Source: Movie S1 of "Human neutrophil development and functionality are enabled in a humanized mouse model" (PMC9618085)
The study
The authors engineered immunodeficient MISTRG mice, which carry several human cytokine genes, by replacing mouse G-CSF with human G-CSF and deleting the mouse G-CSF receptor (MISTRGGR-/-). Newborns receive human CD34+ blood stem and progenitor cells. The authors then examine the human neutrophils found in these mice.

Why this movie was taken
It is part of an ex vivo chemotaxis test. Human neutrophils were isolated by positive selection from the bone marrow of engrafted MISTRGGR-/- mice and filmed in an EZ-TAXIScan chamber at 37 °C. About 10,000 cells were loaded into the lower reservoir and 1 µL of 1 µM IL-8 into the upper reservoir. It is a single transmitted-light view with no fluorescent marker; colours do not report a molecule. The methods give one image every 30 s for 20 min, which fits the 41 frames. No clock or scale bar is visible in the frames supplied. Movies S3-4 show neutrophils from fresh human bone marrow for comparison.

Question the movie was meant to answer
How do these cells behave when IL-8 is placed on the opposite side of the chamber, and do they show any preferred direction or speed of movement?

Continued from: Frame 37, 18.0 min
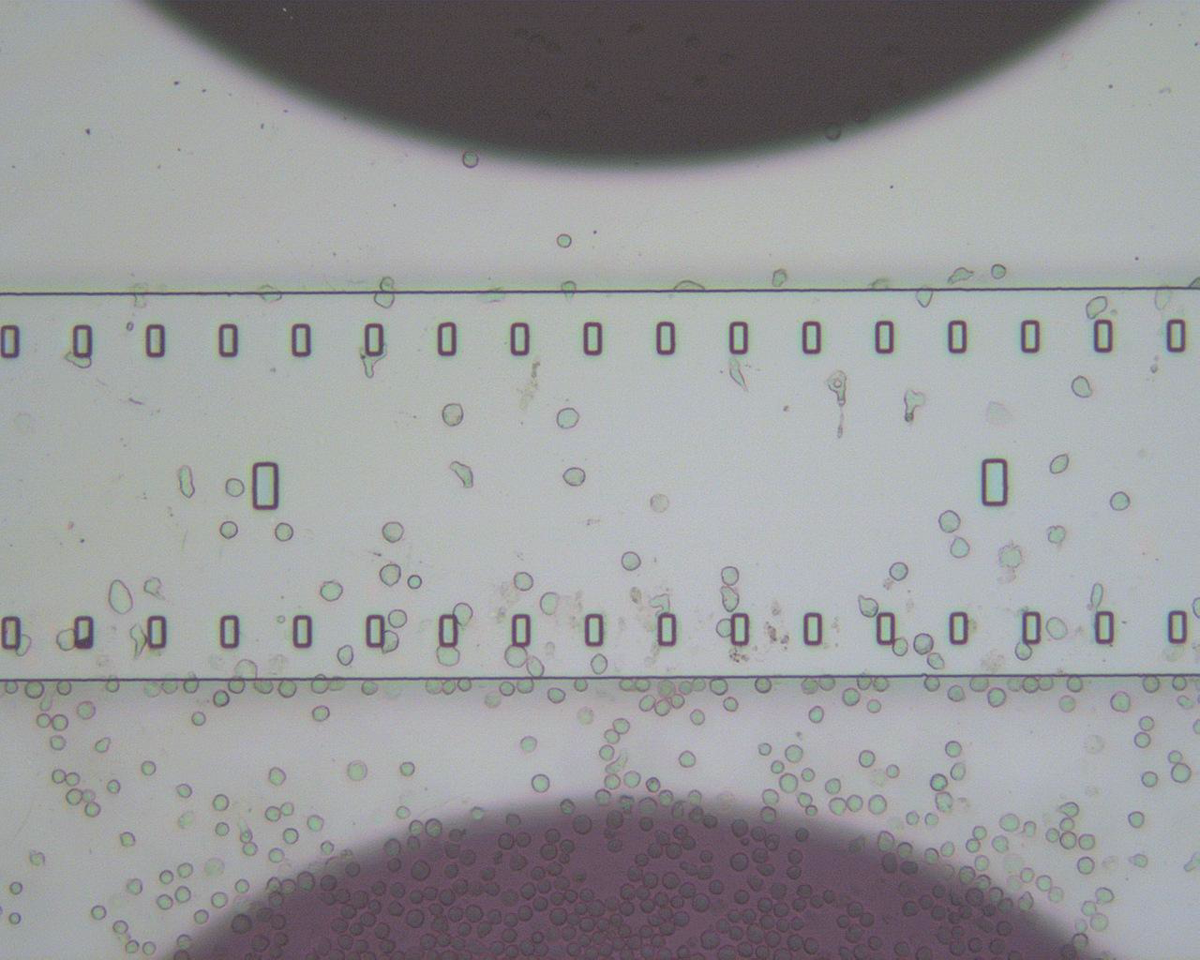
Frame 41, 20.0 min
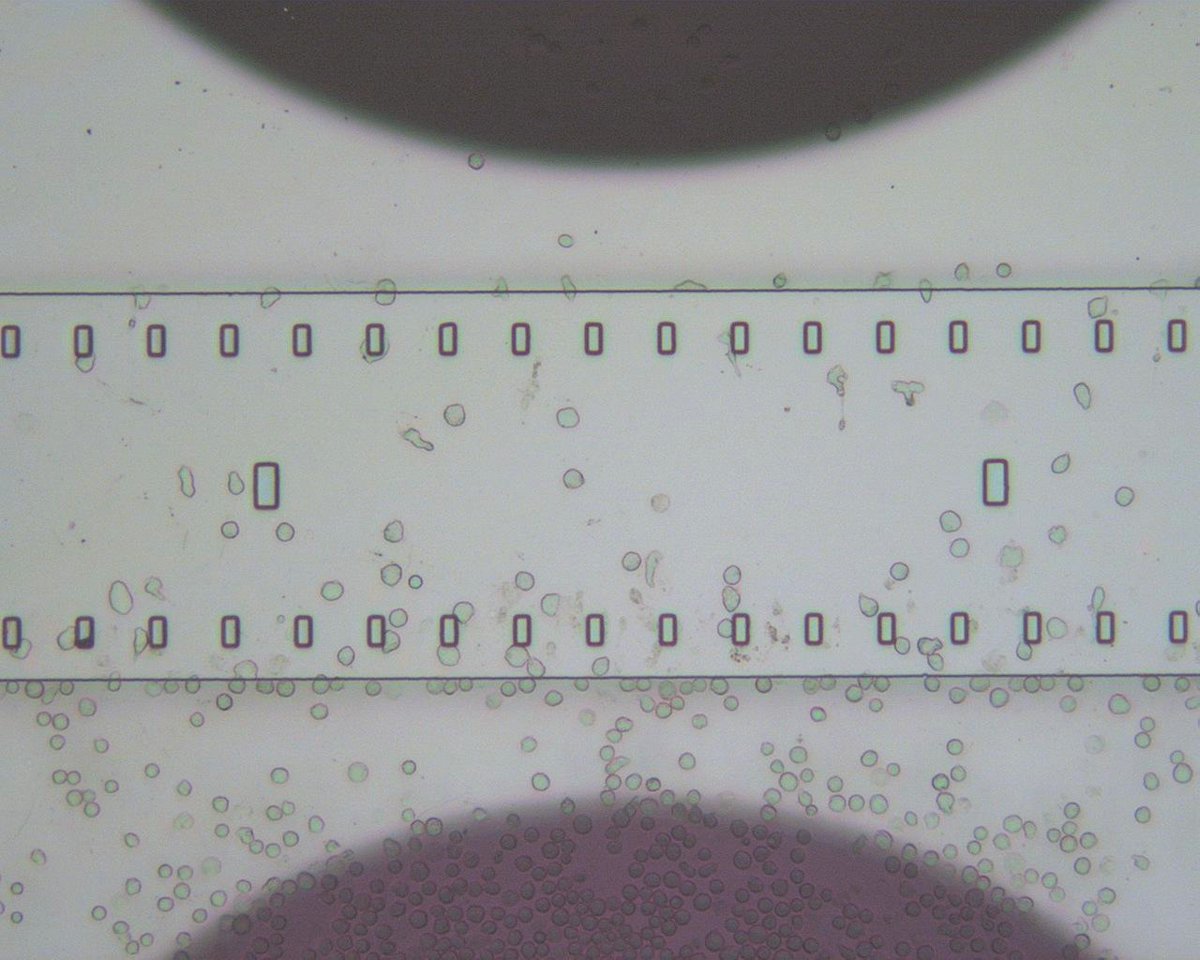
The remaining neutrophils still favour IL-8, but few make real headway. The lobed mid-terrace cell is fastest, crawling diagonally up-gradient about two and a half diameters in 2 min, below the leaders' earlier pace. On the right, the dense-rear cell splits its front, regains one fan, then spreads two opposed lobes, gaining less than a diameter. Repeated competition between actin fronts probably explains that wasted effort. At the far posts, one cell rounds up over a post, while a cell that had once faded to a ghost reaches another with a clear, tapered outline, confirming that it survived. Most border cells still go nowhere, though one narrows and squeezes partway across.

Near the loading side, the late entrant elongates and advances almost two diameters, while a round cell puts out a protrusion. At least one round cell is therefore a late responder, which softens my earlier suggestion of a lasting unresponsive fraction.

Over the movie, a subset shows clear bias toward IL-8, at up to about three diameters per minute (35-40 µm, if the terrace has its usual 260 µm length [PMC5374612]) before slowing. Without a no-IL-8 control here, chemotaxis is strongly suggested but not separated from enhanced random motility.

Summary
Neutrophils typically sense IL-8 through CXCR1/CXCR2. Receptor signalling builds an actin-rich front toward the source, and myosin contracts the rear. None of these molecules is visible here; the evidence is cell shape and movement. At 0 min most cells are round and crowded at the loading side, though some on the terrace are already irregular. By 0.5-1.5 min a subset crawls toward IL-8 while round neighbours stay put, which argues against flow. From 3.5 to 6.5 min, elongated, tailed cells cross the terrace, the fastest at about three diameters per minute, and the leaders cross the far border. Some cells turn sideways at posts, then realign. From about 8 min progress becomes uneven. By 13 min cells are collecting at the far border, where most stall or round up. At 15-20 min only a few cells still climb, mostly slowly, yet one enters at about 14.5 min and crawls well past the near posts. Departure of the fastest cells, receptor desensitisation or gradient decay could each explain the slowing.

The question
The movie answers this partly. A responsive subset prefers the IL-8 side: in automated short tracks, about 70-90% of moving steps point within 60° of the source and fewer than 10% point away. Reorientation after detours (3.5, 10.5 min) is also hard to explain by random motility alone. Without a no-IL-8 or uniform-IL-8 control, however, the bias cannot be assigned to IL-8; none of the companion movies is such a control. Speed has no single preferred value. Taking the terrace as the usual 260 µm [PMC5374612], moving cells have a median of about 12-15 µm/min in the first 8 min, peak near 35-40, and fall to about 9 after 13 min. Measured the same way, fresh human marrow neutrophils in the two companion movies show a similar bias but higher early medians, about 17-25 µm/min, and more of them move. That is only two movies, with different cell loading and unknown donors, so the directional response looks shared but equal speed is not shown.

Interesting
1. Round cells hold their places on the terrace for 20 min beside crawlers, although a few respond late. They may be less mature, low in CXCR2, or damaged by isolation. The difference in behaviour is clear; its cause is uncertain. Sorting by CXCR2, CD10 and viability before the assay would test this.

2. Cells stall and lose polarity at the far border (6.5-20 min). Many fresh marrow neutrophils also gather just past this border, although some go farther, so the chamber probably contributes: a flattened gradient, receptor saturation or desensitisation, or poor traction where the shallow channel ends. I am confident of the stall, not its cause. A fluorescent tracer would map the gradient, and varying dose and terrace depth would separate sensing from traction.

3. Some cells repeatedly split their fronts (10.5, 15.5, 20 min), and others tow long tails with a small terminal body. Human neutrophils with a rear-retraction defect also elongate and slow in this type of chamber while still orienting normally [PMC9630475]. Competing actin fronts and weak rear contraction or de-adhesion are therefore likely, but I am only moderately sure. Live actin and myosin imaging, with mild ROCK or β2-integrin inhibition, could test both, using fresh marrow neutrophils as comparison.

